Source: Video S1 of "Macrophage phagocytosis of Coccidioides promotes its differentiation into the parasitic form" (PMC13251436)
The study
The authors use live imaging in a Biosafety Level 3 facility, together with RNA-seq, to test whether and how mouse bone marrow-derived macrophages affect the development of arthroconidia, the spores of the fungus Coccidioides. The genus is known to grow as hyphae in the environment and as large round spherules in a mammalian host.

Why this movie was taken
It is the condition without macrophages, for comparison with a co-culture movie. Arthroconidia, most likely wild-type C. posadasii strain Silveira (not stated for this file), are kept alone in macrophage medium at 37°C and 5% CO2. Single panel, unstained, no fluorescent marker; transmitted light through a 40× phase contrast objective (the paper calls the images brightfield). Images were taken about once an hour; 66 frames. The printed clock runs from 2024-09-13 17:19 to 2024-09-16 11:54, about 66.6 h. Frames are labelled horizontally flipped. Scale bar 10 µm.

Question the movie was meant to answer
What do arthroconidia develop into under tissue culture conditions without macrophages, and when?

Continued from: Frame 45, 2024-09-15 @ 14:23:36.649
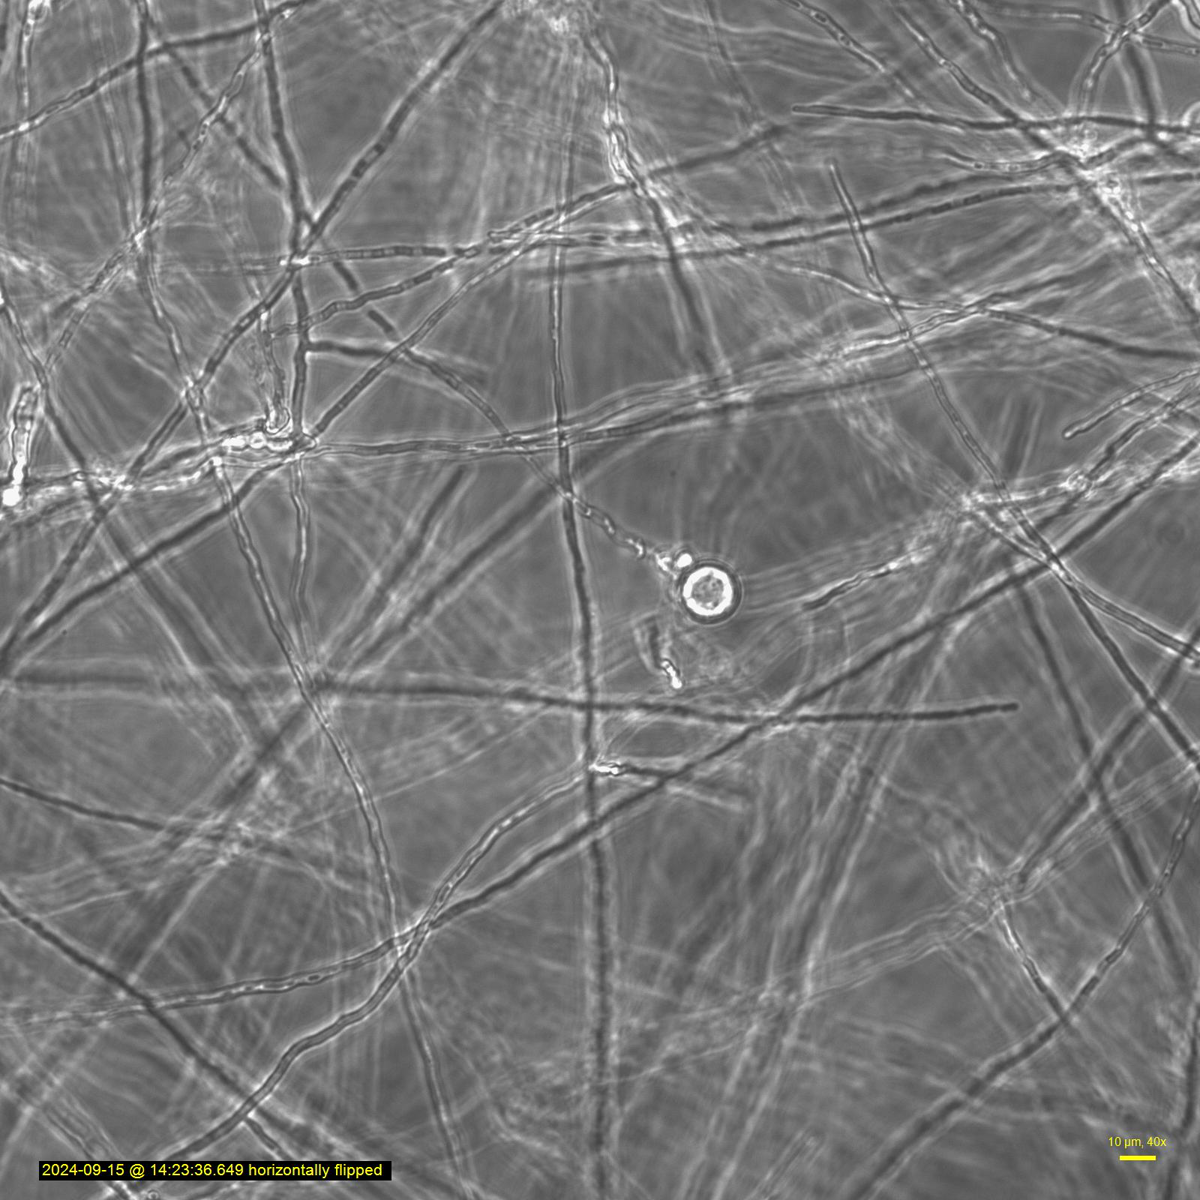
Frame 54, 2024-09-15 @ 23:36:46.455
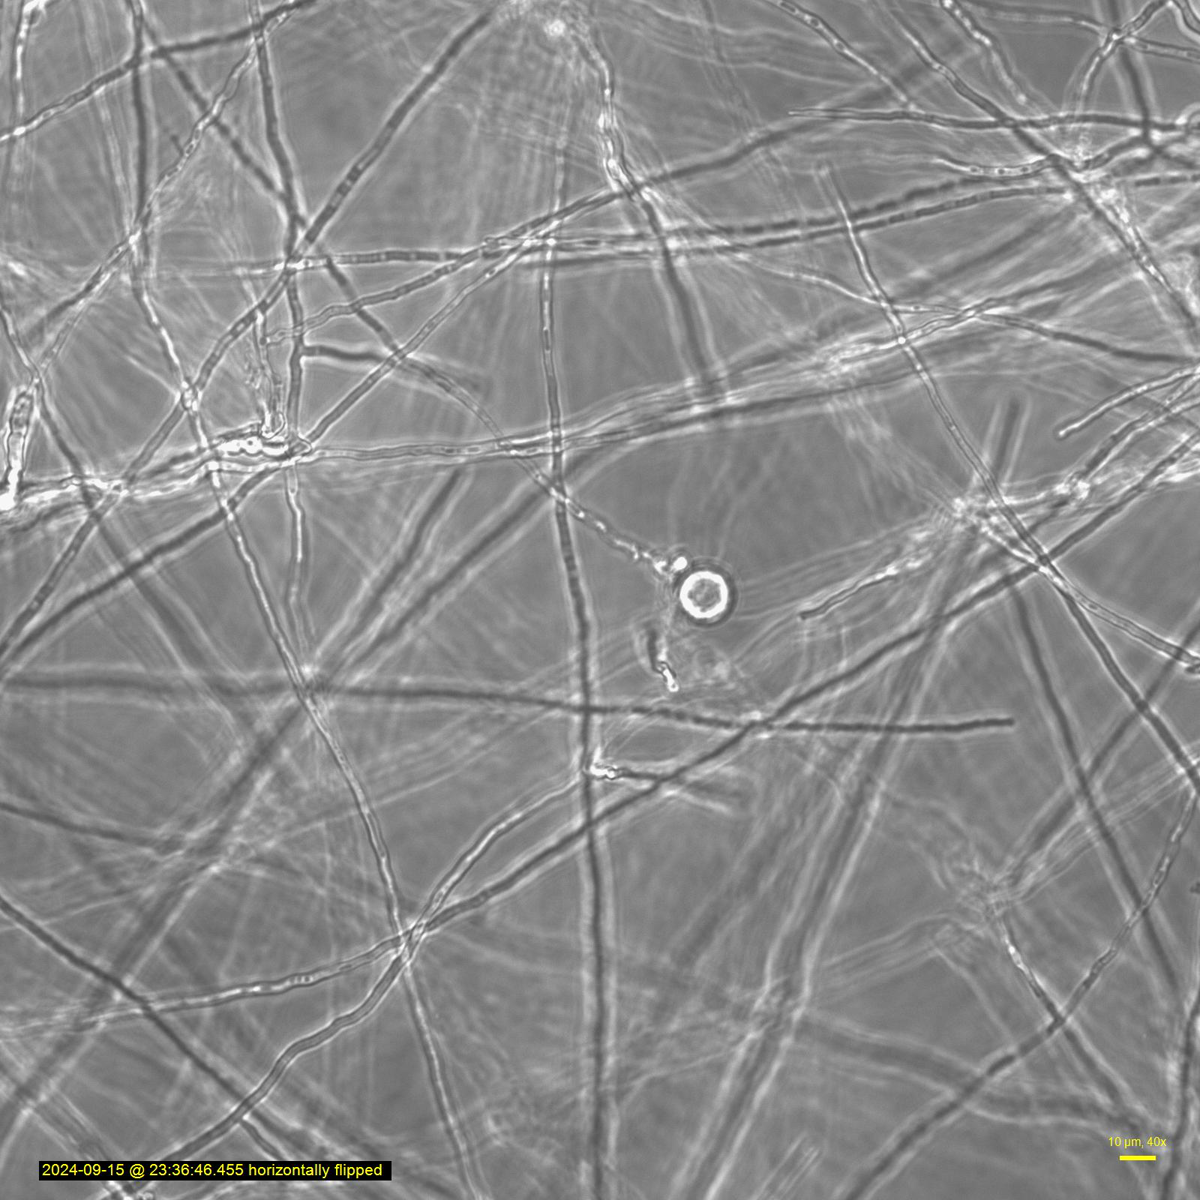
The mycelium has stayed in arrest rather than merely pausing. Between about 45 and 54 hours, none of the free hyphal tips I can follow clearly lengthens, and no new branch appears in focus. The long hypha below the round cell slides about 4 µm sideways while the round cell stays where it is, so that filament is being pushed or is settling, not growing. Nutrient, oxygen or pH limits remain probable causes, but this movie cannot separate them.

The culture as a whole may not be inert. The gaps between hyphae have brightened steadily since the mat formed and still do. More biomass scattering light above this plane could do this, as could a colour change as the medium acidifies. The same haze dilutes contrast, so hyphae that now look paler with visible walls need not have lost cytoplasm. In other work, *Coccidioides* makes arthroconidia by alternating dense and degenerating compartments; here nothing thickens, rounds or separates.

The round cell stays near 14 µm and undivided. Its interior changes with focus, so its bright rim is not evidence of maturation.

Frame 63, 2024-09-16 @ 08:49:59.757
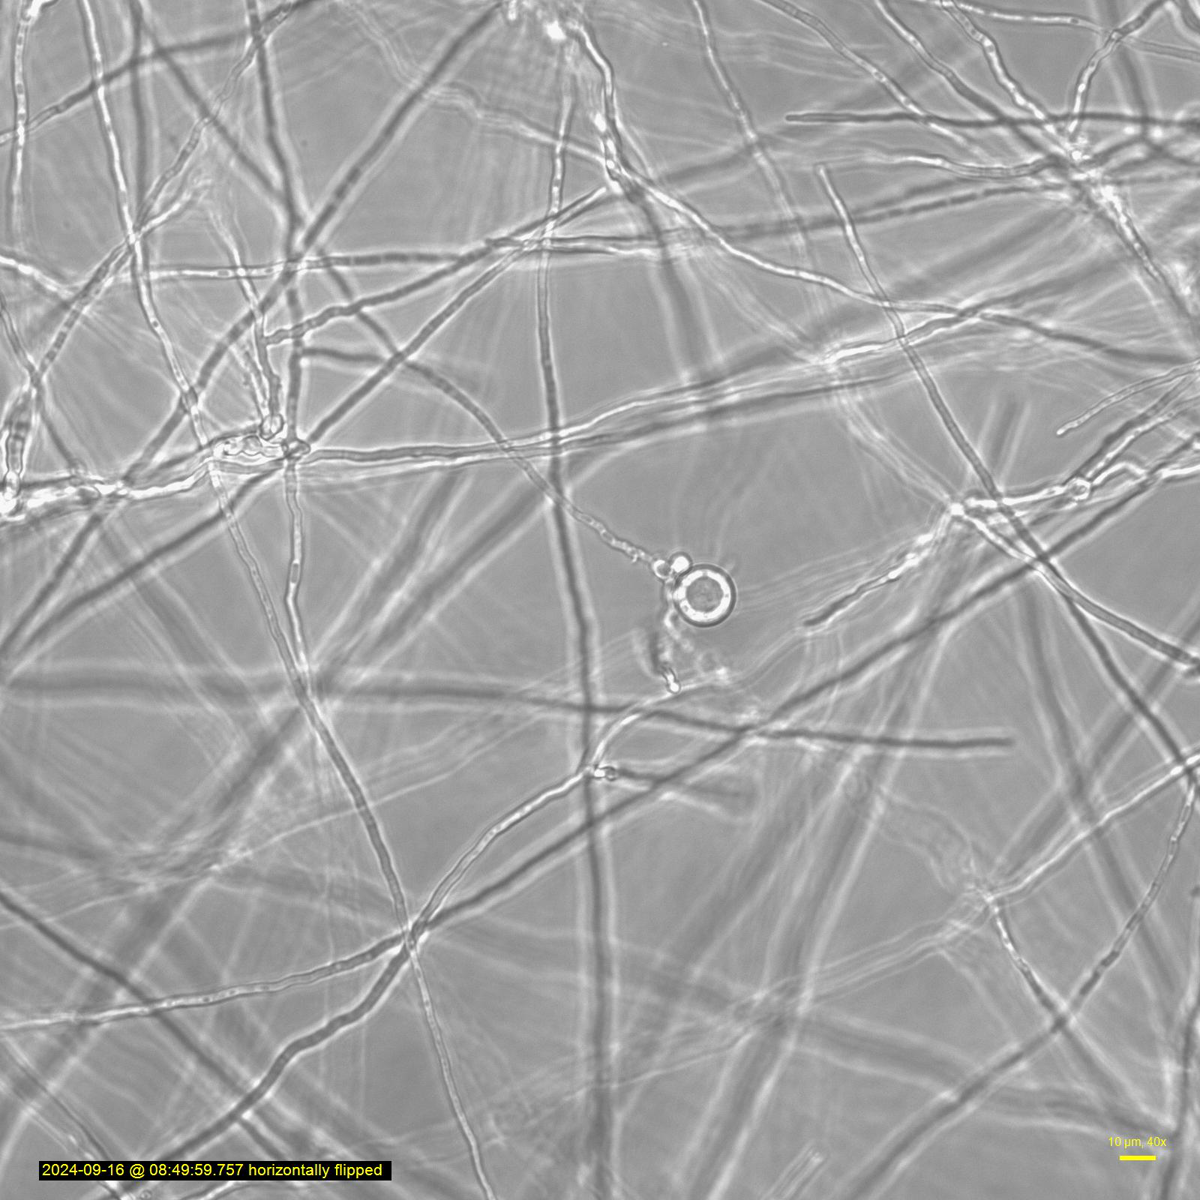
The mycelium remains arrested at about 63 hours. Several free tips stay where they were nine hours ago, including those flanking the dense bundle beyond the round cell. The long hypha below that cell shifts sideways by about 6 µm without its tip advancing, so the filament is settling or being carried by its neighbours, not growing. Nutrient depletion, hypoxia or acid could still account for the arrest, and viability cannot be judged from contrast alone.

Most of the hyphae I compared at similar focus fade a little further, but by about as much as the brightening background would dilute their contrast, so loss of cytoplasm is not shown. No compartments visibly thicken, round up or separate into new arthroconidia.

The round cell stays near 14–15 µm, with a thick-looking rim and granular interior. Small round bodies lie against it beside a beaded filament and a curved tube. It arrived with that clump, so it may be a swollen spore or a compartment of that filament, though continuity is unproven. It neither ruptures nor visibly forms endospores.

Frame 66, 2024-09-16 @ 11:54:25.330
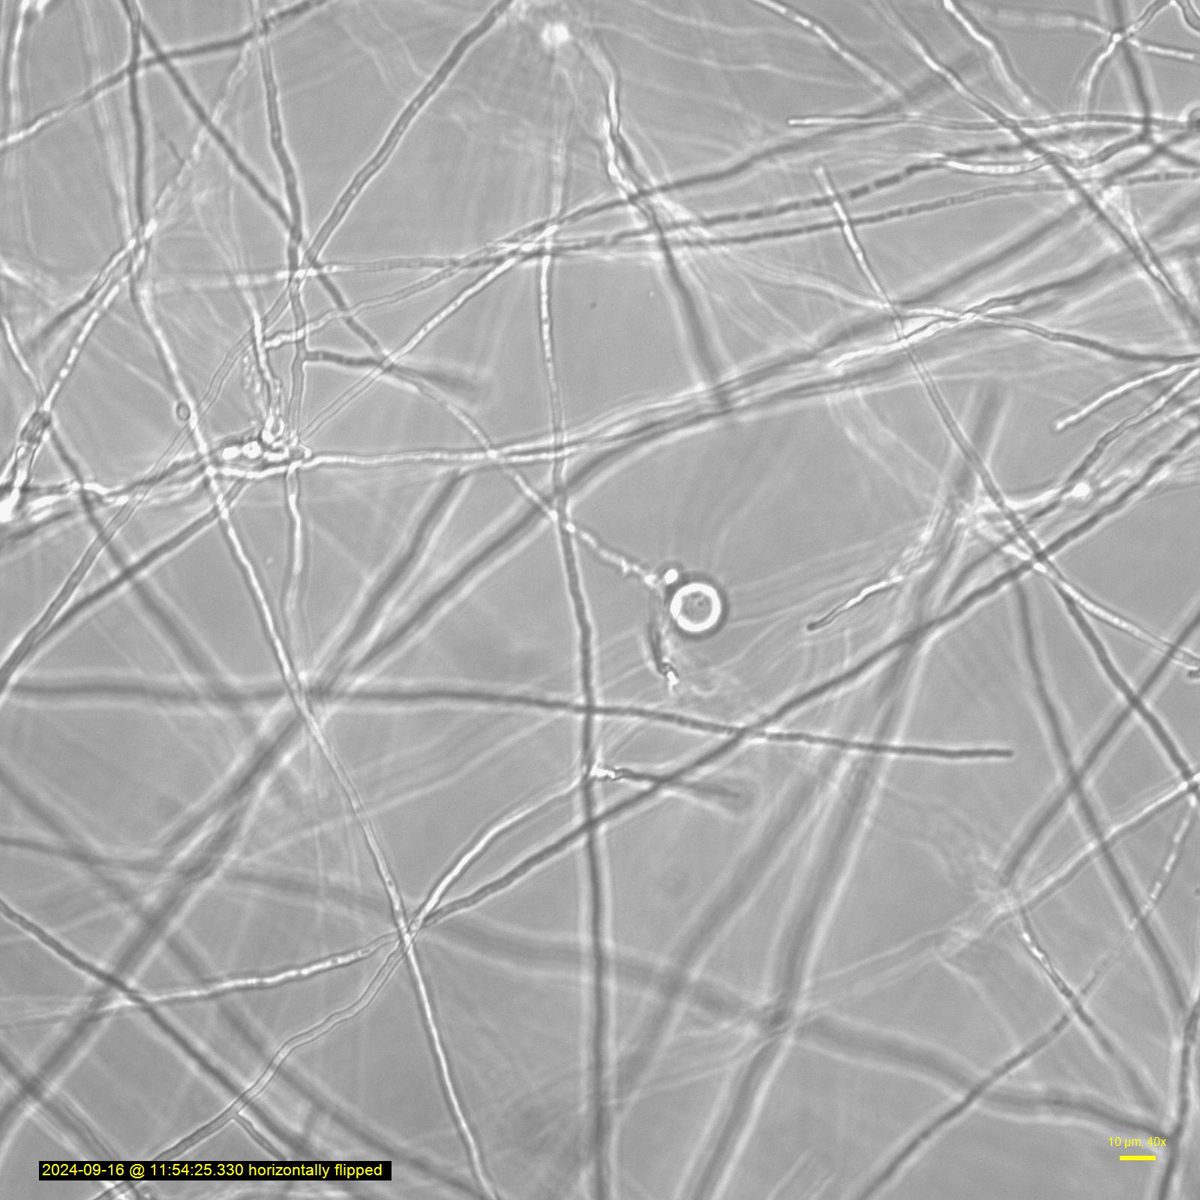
Over the last three hours the mycelium stays arrested, about 26 hours after the followed tips came to rest. The free tips flanking the dense bundle hold their positions, and the long hypha below the round cell moves sideways by about 3 µm without lengthening. The round cell shifts by a similar distance, so this part of the mat is being carried, not growing. Hyphae that seem to appear or vanish in between are entering or leaving the focal plane. The background keeps brightening, so biomass out of focus or the medium itself may still be changing.

One hypha near the upper bundle shows a row of short dark and pale segments, a few micrometres each. The row is recognisable at more than one focus and has been there since about 38 hours. Its contents are therefore probably uneven, from vacuoles or septate compartments. This could precede arthroconidium formation, but in more than a day nothing swells or separates.

The round cell remains about 15 µm across, with no resolvable internal division, rupture or endospore release. It is at most spherule-like, and its identity is unproven.

Without macrophages, then, the arthroconidia swelled by 14 to 18 hours, formed germ tubes by about 16 to 23, branched from about 30, and became mycelium. Warmth, CO2 and medium did not visibly yield a mature spherule here.

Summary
Arthroconidia are dormant, walled hyphal fragments that restart growth by either of two programmes: polarised hyphae or rounded spherules. Here they stayed compact for about nine hours, probably rehydrating and restarting metabolism. From about 14 to 18 hours many swelled evenly to 7–8 µm, and the first outgrowths appeared from about 16.5 hours. The one spore that never drifted swelled, had a short germ tube by about 22.5 hours, and reached about 60 µm by 27.7 hours. A side projection kept its distance from the spore, so extension was confined to the tip, probably driven by polarised secretion, wall synthesis and turgor. Older hyphae branched from about 30–33 hours, and one tip reached 55–60 µm per hour, building a layered mycelium by 36 hours. The fastest followed tip advanced nearly 80 µm in one hour just after that. Tips then slowed sharply and came to rest one after another between about 38 and 41 hours, and those in focus stayed arrested to 66.6 hours. One round cell swelled from about 7 µm at 21.5 hours to 14 µm by 34, then stopped, without visible division or release of endospores.

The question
In this field, arthroconidia without macrophages develop predominantly into hyphae. Swelling and first outgrowths appear at 14–18 hours (clock 2024-09-14 @ 11:45), clear germ tubes by about 18–28 hours (20:58), and branched mycelium by 36 hours (2024-09-15 @ 05:10). Later frames show arrest, with no mature spherule. The movie answers the dominant fate clearly. It answers timing only partly, because spores drifted, hourly sampling is coarse, and only one spore was stationary throughout germination. It cannot exclude rare spherule initiation, given the round cell, or fates outside the focal plane. In the paired co-culture movie, round cells reach about 30 µm by 45 hours and about 40 µm by the end, far beyond the one seen here. That contrast fits an effect of macrophages, but it is one field of each. In other work, similar macrophage-type medium did yield spherules at 39°C and 10% CO2, and sparser spores in spherule medium gave more hyphae (PMC11774042). The outcome here therefore belongs to these conditions and density, not to the medium alone.

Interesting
First, one round cell persisted at 14–15 µm amid hyphae. It could be a small or abortive spherule or a swollen spore or hyphal compartment, and a blurred tube rose at its edge. I am confident it persists but unsure what it is. Nuclear and chitin stains, z-stacks and spherule-specific transcripts would help.

Second, followed tips stopped within about three hours of each other. This suggests a shared limit, such as nutrients, oxygen or pH, though light exposure or loss of viability is possible. Yet the background kept brightening to the end, so growth above this plane or acidification of the medium may have continued. I am fairly sure of the arrest in focus and unsure of its cause. Exchanging medium, measuring oxygen and pH, viability staining, z-stacks and unilluminated wells would separate these.

Third, even swelling preceded the germ tube in the stationary spore and in the drifting ones. Swelling may be a stage shared by both programmes, making the later onset of polarity the decision point. I am fairly sure of the order, but the shared stage is a guess. Tracking many immobilised spores with a polarity reporter, and adding macrophages before or after swelling, would test it.

